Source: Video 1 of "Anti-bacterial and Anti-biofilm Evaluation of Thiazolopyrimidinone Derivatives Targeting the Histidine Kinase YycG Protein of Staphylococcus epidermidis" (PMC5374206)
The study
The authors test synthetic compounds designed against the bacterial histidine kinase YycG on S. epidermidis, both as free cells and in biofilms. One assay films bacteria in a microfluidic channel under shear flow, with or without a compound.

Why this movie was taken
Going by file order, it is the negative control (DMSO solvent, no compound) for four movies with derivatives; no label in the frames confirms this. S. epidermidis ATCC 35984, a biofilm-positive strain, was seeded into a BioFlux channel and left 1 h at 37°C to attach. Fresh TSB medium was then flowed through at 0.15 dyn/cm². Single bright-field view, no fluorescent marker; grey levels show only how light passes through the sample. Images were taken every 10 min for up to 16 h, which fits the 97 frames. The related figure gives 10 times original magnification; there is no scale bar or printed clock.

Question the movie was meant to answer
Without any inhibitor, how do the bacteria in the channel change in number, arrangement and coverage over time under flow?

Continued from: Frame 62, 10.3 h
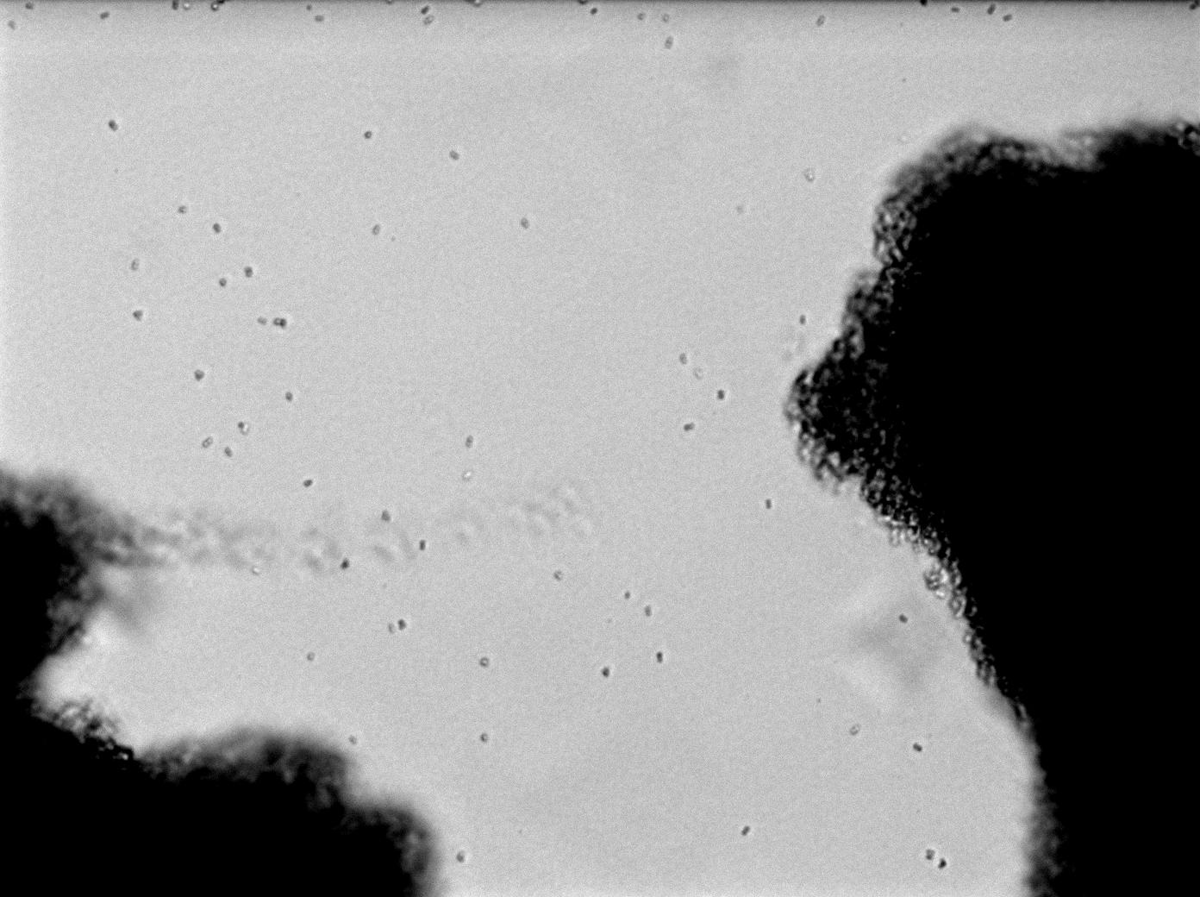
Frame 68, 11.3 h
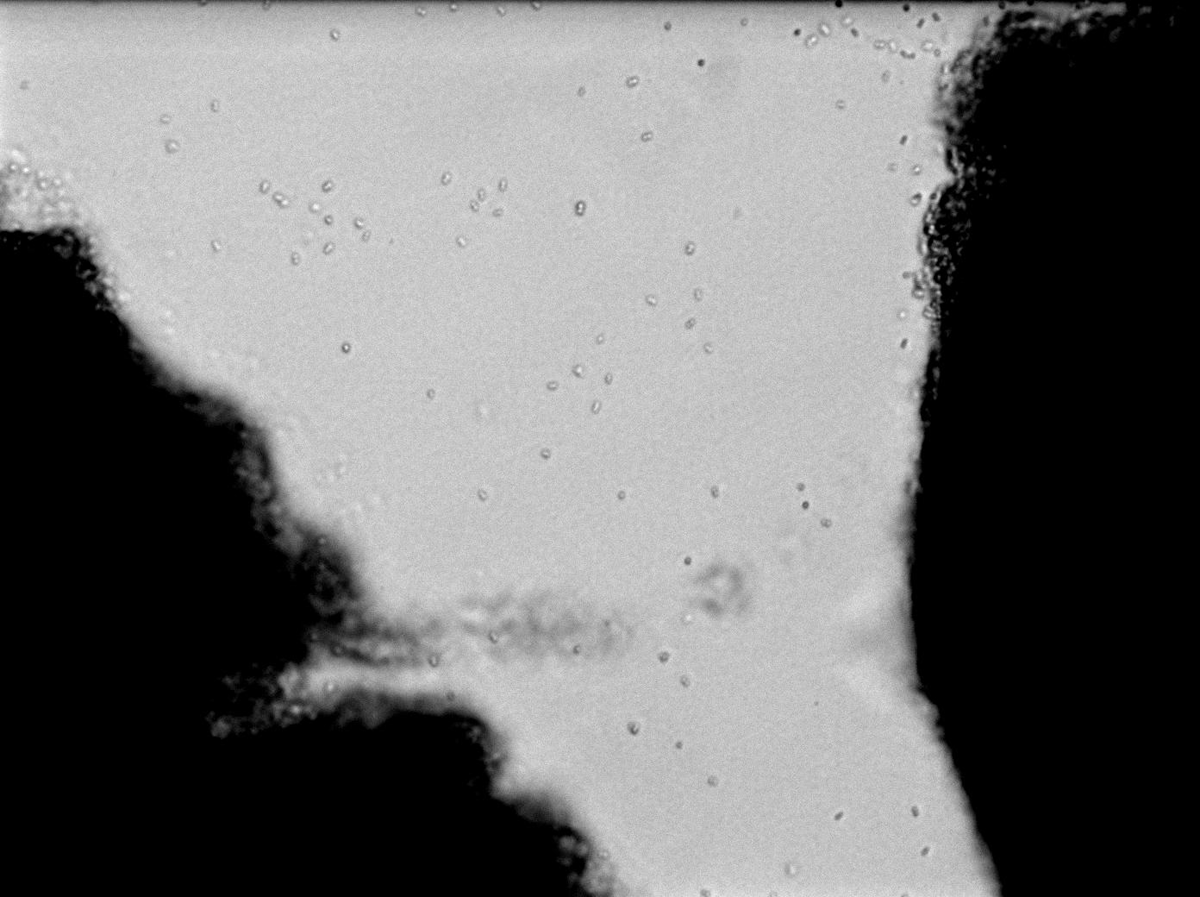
The downstream aggregate is pressing against the far channel edge instead of washing out; its other side lies beyond the view, so whether it blocks the whole channel is unknown. Its upstream point swings toward that edge until 10.8 h, when the mass meets it; turning then slows, and the irregular face becomes a nearly flat front. The middle of this front later bulges slightly upstream, consistent with division within a confined, deformable mass, though pressure from hidden biomass could contribute. Cocci gather where the front meets the edge, probably trapped there or shed. Loose cocci keep changing place, so some flow probably persists through gaps or out-of-focus layers.

The suspended string of cocci bends toward the aggregate and nearly reaches its face at 10.8 h. It could be linking the two, although a streamer following diverted flow would also bend.

The upstream mass expands gradually, then lurches between 11.1 and 11.3 h: its upper lobe folds against the lower one, narrowing their gap to a slit. That is too abrupt for division, so soft biomass has probably yielded or been pushed from upstream.

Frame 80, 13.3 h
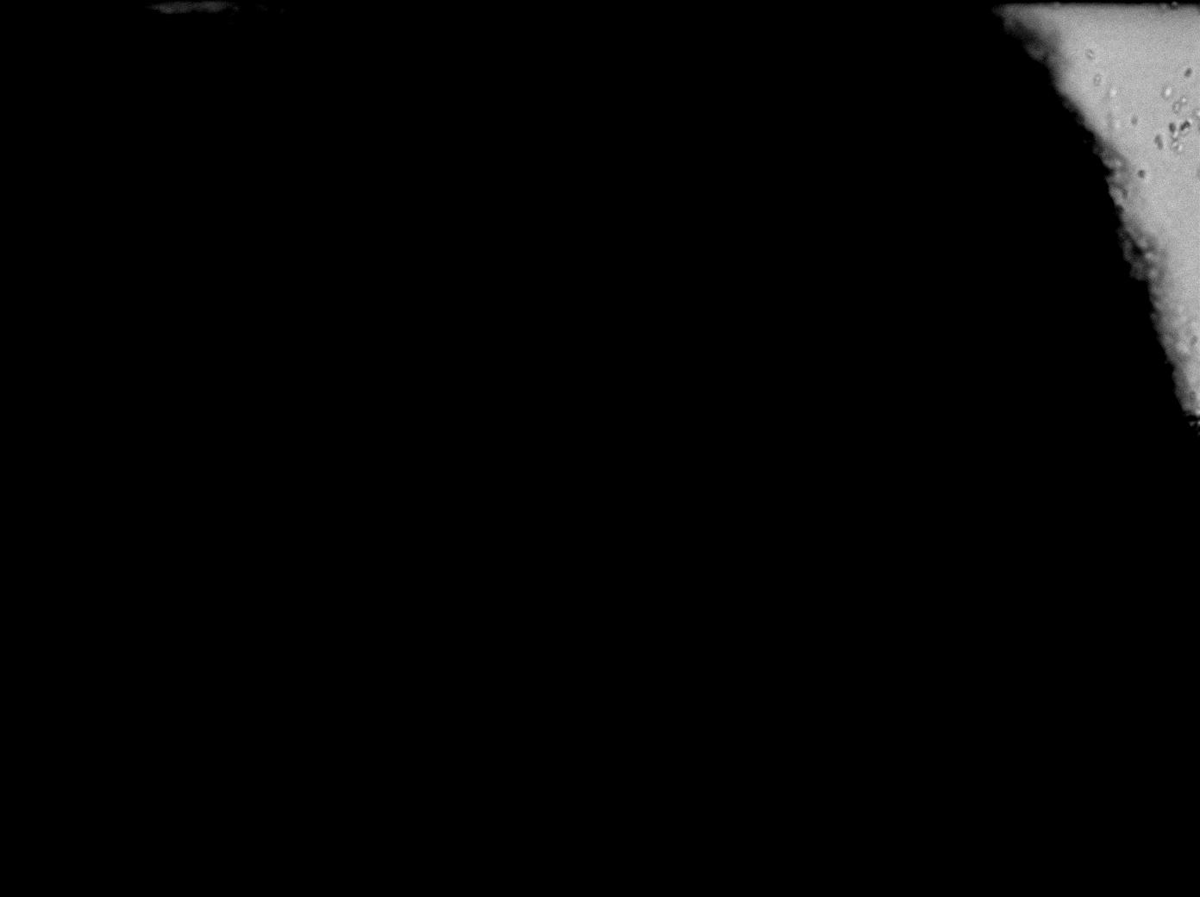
Biofilm-scale biomass now covers nearly the whole field because the upstream mass advanced into the downstream aggregate, not because founders spread over this wall. From 11.4 to 12.3 h its front moved about a tenth of the view width every 10 min while recognisable lobes and a notch shifted with it, so whole-body movement and turning contribute. It also filled out along the far channel edge. Division within it and pressure from hidden biomass probably add to the advance. The suspended string broke into separate out-of-focus clumps by 11.4 h and the last had left the view by 12.3 h, so it did not hold the masses apart or together.

The downstream aggregate bulges slowly upstream until 12.3 h. The two faces then appear to meet at about 12.5 h, and the remaining gap on the side away from the edge closes by 13.0 h. The downstream face is meanwhile driven back downstream, so its hold was at most temporary. This displacement favours real pushing over mere overlap in depth, but matrix fusion cannot be seen.

Loose cocci increase, then crowd where the two faces meet at 13.0 h, probably shed or swept there and trapped. By 13.3 h only a wedge along the far edge stays clearly open, probably carrying much of any remaining flow. Darkness shows light-blocking thickness, not viability; cells deep inside may be nutrient-limited.

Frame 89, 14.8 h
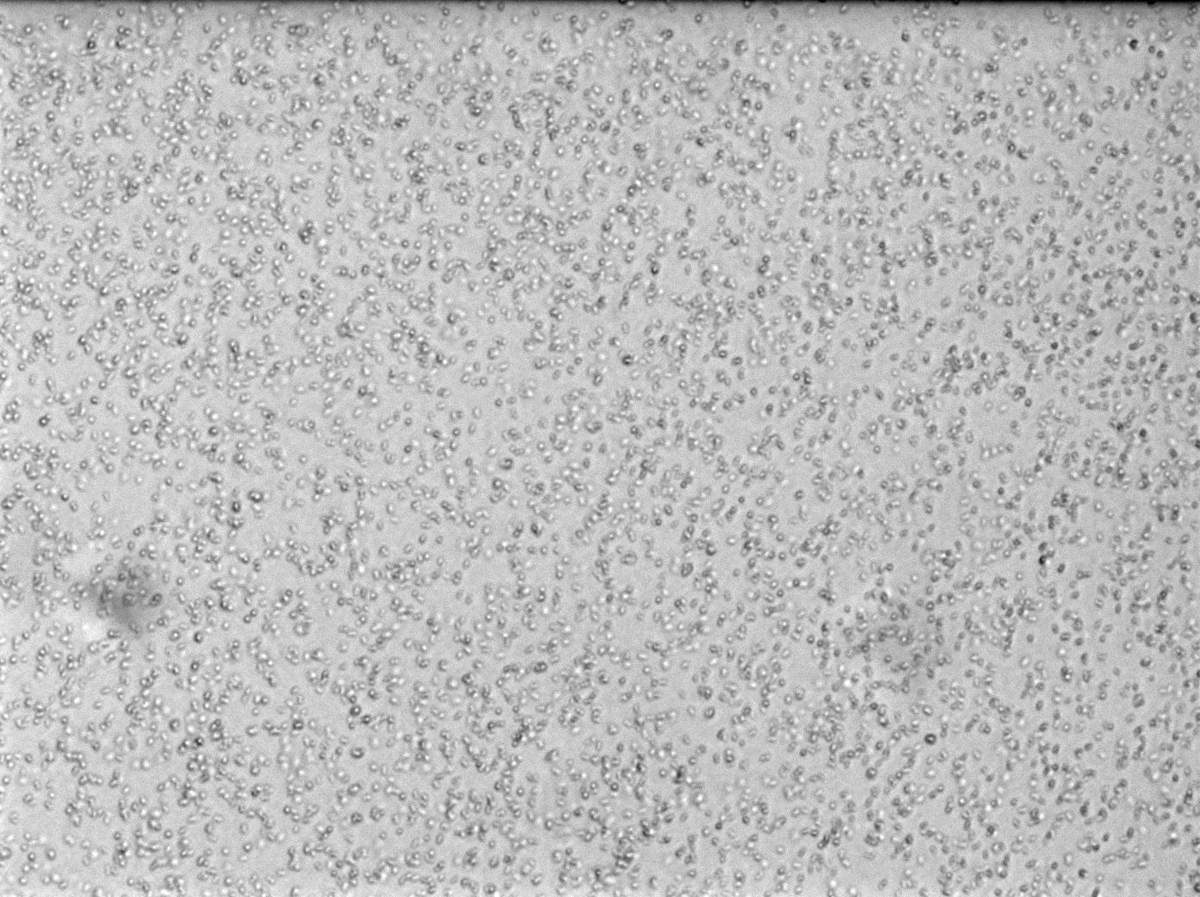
The advancing mass first blocked the view entirely, then was lost as a body. It had filled the last wedge by 13.6 h, and no light passed anywhere until about 14.0 h. From 14.1 h its margin drew back from the far channel edge, opening a strip about one-twentieth of the view height that became crowded with cocci and small clumps. The plug was not firmly stuck: irregularities of that margin slid downstream together, from about 7% to 12% of the view width per 10 min between 14.1 and 14.6 h, and a thinner patch followed from upstream. By 14.8 h the mass was gone.

The strip probably carried flow along the plug and may have eroded it, while obstruction could have raised the pressure behind it. Loss within about 10 min, after creeping motion, favours mechanical release over starvation or gradual matrix breakdown, though secreted surfactants or enzymes could have weakened it. In S. aureus, microcolonies in the same type of channel sometimes block it or detach and go downstream (PMC6637047).

Left behind are a few thousand cocci, mostly singles and doublets. They are far too many to come from division in 10 min, so they were probably exposed beneath the plug or shed from it. Sharp focus places many near the wall, but one frame cannot show attachment.

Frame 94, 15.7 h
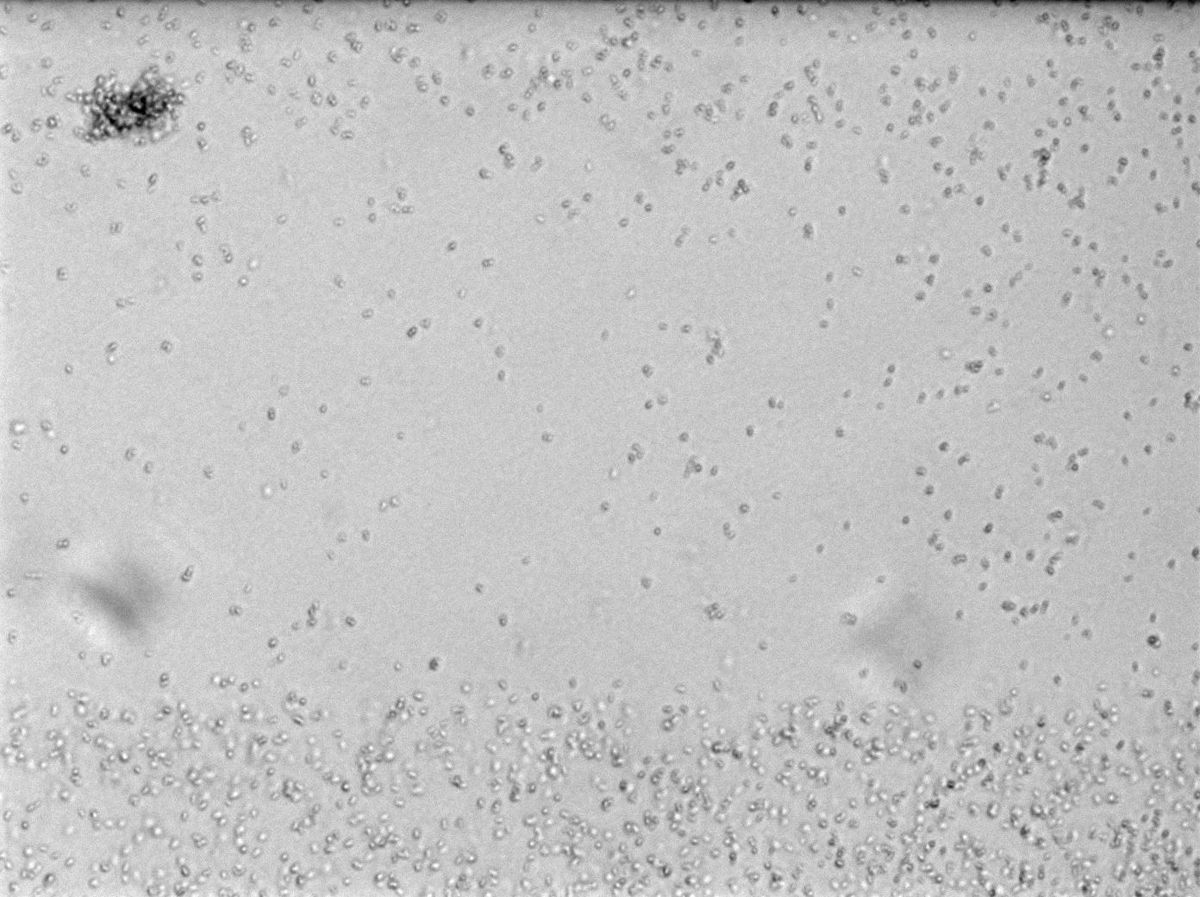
The wall is now swept by streams of shed cocci, while only a small population stays attached. The crowd shifts from the visible channel edge at 15.0 h to the opposite side by 15.2 h. At 15.3 h it forms dense bands along the flow axis separated by a clear lane, and by 15.7 h one thinned band remains opposite the visible edge. Non-motile cocci mix little across laminar flow, so the bands probably trace shifting sources or flow paths around upstream biomass. Such fast relocation argues against division and shows that most cells at 14.8 h were transient, not exposed residents. Ragged clumps of many cocci pass as well: a dark one stands among the cells at 15.2 h and has left that place by 15.3 h, so cohesive fragments are still being shed along with single cells.

In the cleared middle, many singles, doublets and small groups keep their places from 15.5 to 15.7 h, so these have probably attached. An aggregate near the channel edge appeared abruptly by 15.0 h and has held since, more consistent with capture than growth.

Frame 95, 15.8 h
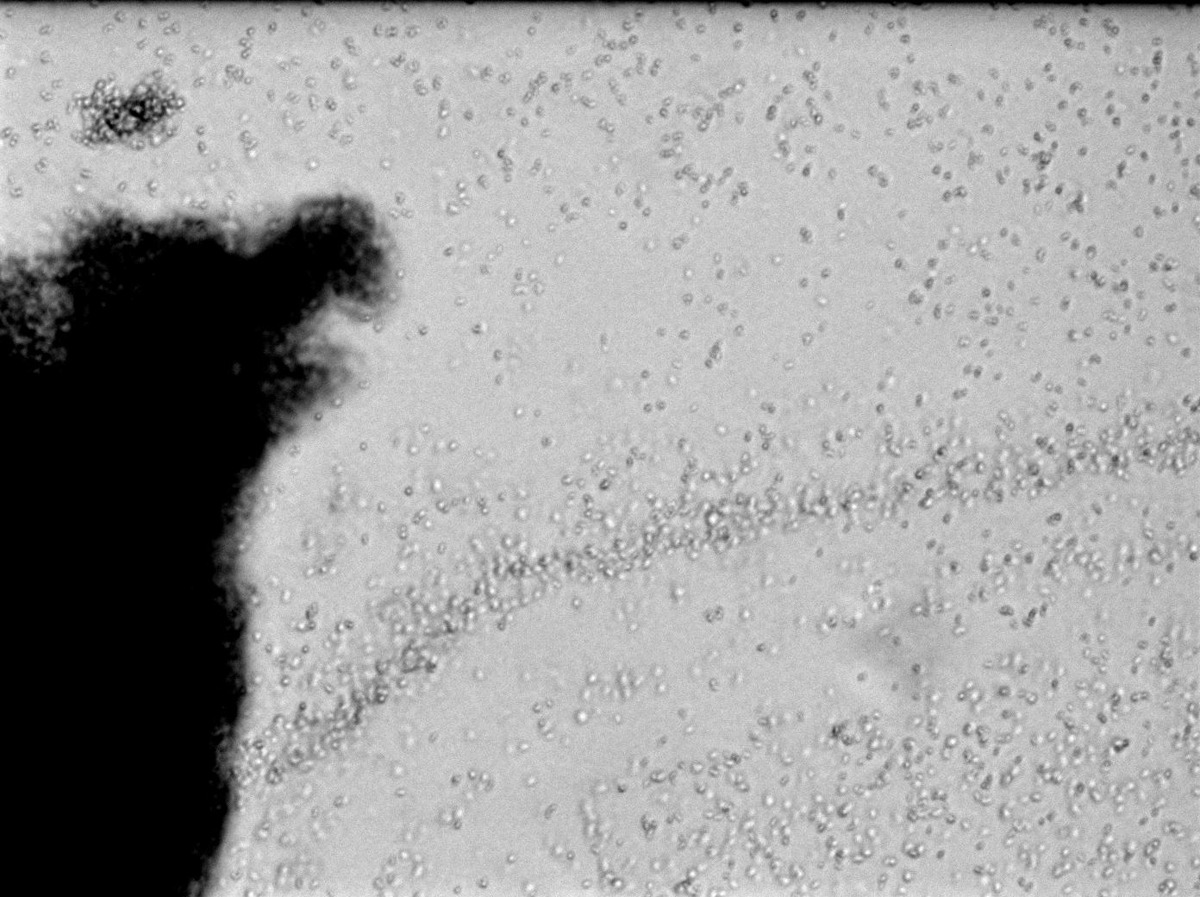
Upstream biofilm is still sloughing: another huge cohesive mass has entered within about 10 min, far too fast for local division. It blocks nearly all light across its interior, so cells are stacked deeply. Its leading lobes remain joined, probably by PIA, Aap or extracellular DNA, but one frame cannot show whether it has lodged or is passing.

Shed cocci now form a narrow streak that starts beside the mass's downstream face and curves toward mid-channel, where the surface was sparse at 15.7 h; the older band has thinned. This supports my guess that bands trace flow around upstream biomass. The streak probably follows flow bending round or through the mass, perhaps carrying cells eroded from it.

Several small groups downstream, and the aggregate near the visible channel edge, have kept their places despite the rerouting, strengthening the case that they are attached. The 14.8 h collapse thus emptied this field without exhausting the upstream biofilm.

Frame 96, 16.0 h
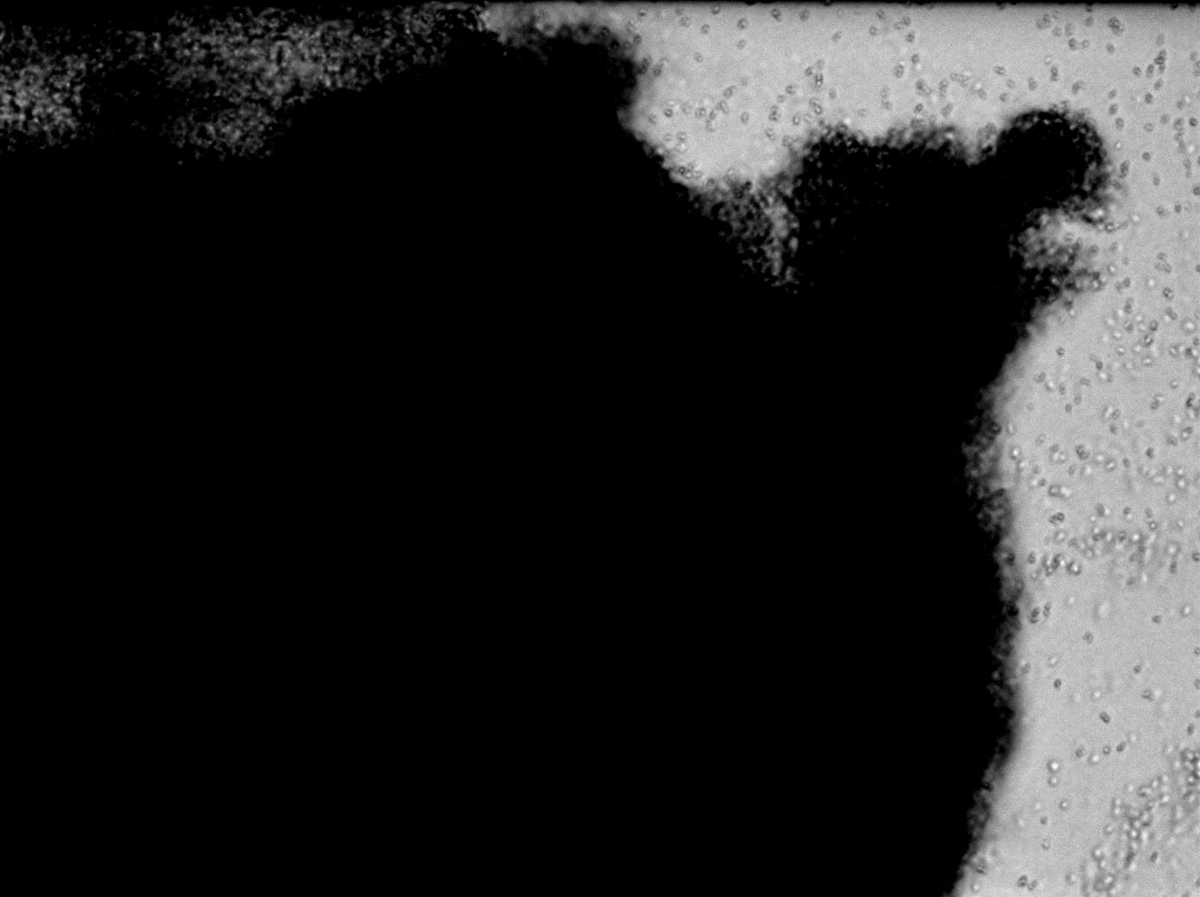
The cohesive mass is still travelling, which settles the question left open at 15.8 h: it had not lodged. Its hooked leading lobe, the notch beneath it and a thinner patch behind all advance together by about 60% of the view width in 10 min, shifting slightly toward the visible channel edge. Such preserved form means its cells remain firmly bound under drag, while transport, not division, supplies nearly all the new coverage. A freely carried body would probably cross in seconds, so wall friction or tethers must be slowing it.

Behind the front, thinner biomass reaches the channel edge, and the aggregate held there is hidden, absorbed or dislodged. The streak of shed cocci has moved with the mass and left most of its former path, supporting its dependence on flow around or through the biomass. Some doublets ahead near the edge keep their places, probably attached. Late coverage therefore mainly reports passing biofilm from upstream, rather than stable colonisation of this wall.

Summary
*S. epidermidis* builds biomass here by dividing while daughters stay joined, probably through PIA, Aap or extracellular DNA, but the bond to the wall is the weaker link. About 80–90 founder bodies fell to 35–40 by 2.0 h. Anchored survivors grew into microcolonies; one went from about 8–10 to 45 cocci between 2.0 and 4.0 h, a doubling time of roughly 50–75 min. Between 4.4 and 6.7 h most colonies left whole, some after rolling, folding or lifting off the wall.

From 8.3 h, huge aggregates arrived from upstream. They slowed, turned and deformed, met by about 12.5 h and blocked the whole view from 13.6 to 14.0 h. The plug then drew back from the visible channel edge, slid slowly downstream and was gone by 14.8 h, leaving thousands of cocci, mostly transient, which then formed moving bands along the flow. Another mass entered by 15.8 h, crossed most of the view by 16.0 h and had slowed to about a tenth of the view width per 10 min by 16.2 h.

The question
The movie answers this partly. Number, arrangement and coverage do not rise steadily: scattered founders (0.0 h) give way to a few growing microcolonies (4.0–6.1 h), then a nearly bare wall (8.1 h), rising and finally complete coverage by aggregates from upstream (10.3–14.5 h), collapse into dispersed cocci (14.8 h) and renewed coverage (16.0 h). Local growth is clear only in the early microcolonies; late coverage mainly reports transport.

The supplement lists this movie as the DMSO control. In the four movies listed as derivatives, cocci stay sparse and no light-blocking mass appears through 16 h. At 2.0 h about half to three-quarters of their founder sites are still occupied, against one in ten here. Untreated cells therefore multiply yet hold their places less, so early loss probably goes with growth. Opaque masses prevent cell counts, bright field shows neither viability, matrix nor firm attachment, and one field per condition cannot give a typical biofilm or an effect size.

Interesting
Colonies detach whole, leaving bare wall (4.4–6.7 h). Cohesion probably exceeds adhesion; I am confident of the loss, less of the cause. Comparing *ica*, *aap* and *atlE* mutants under stepped shear, with the whole channel imaged, would test it.

Cocci trail from a colony (6.1 h) and from upstream biomass (10.3 h) as suspended strings. They may be viscoelastic streamers; the strings are clear, but whether they brake aggregates is uncertain, and the later one broke up by 11.4 h. Labelling PIA and extracellular DNA, adding DNase I or dispersin B, and filming at seconds-scale intervals through depth would help.

The plug vanishes within about 10 min (14.6–14.8 h) after creeping downstream. Pressure behind a blocked channel may drive cycles of plugging and sloughing that spread cells, with phenol-soluble modulins, linked to dispersal in this species (PMC9358717), weakening the matrix. The loss is certain; the mechanism is a guess, and with one plug failure seen, so is any cycle. Recording pressure and flow, and comparing a modulin- or *agr*-deficient strain, could separate these.

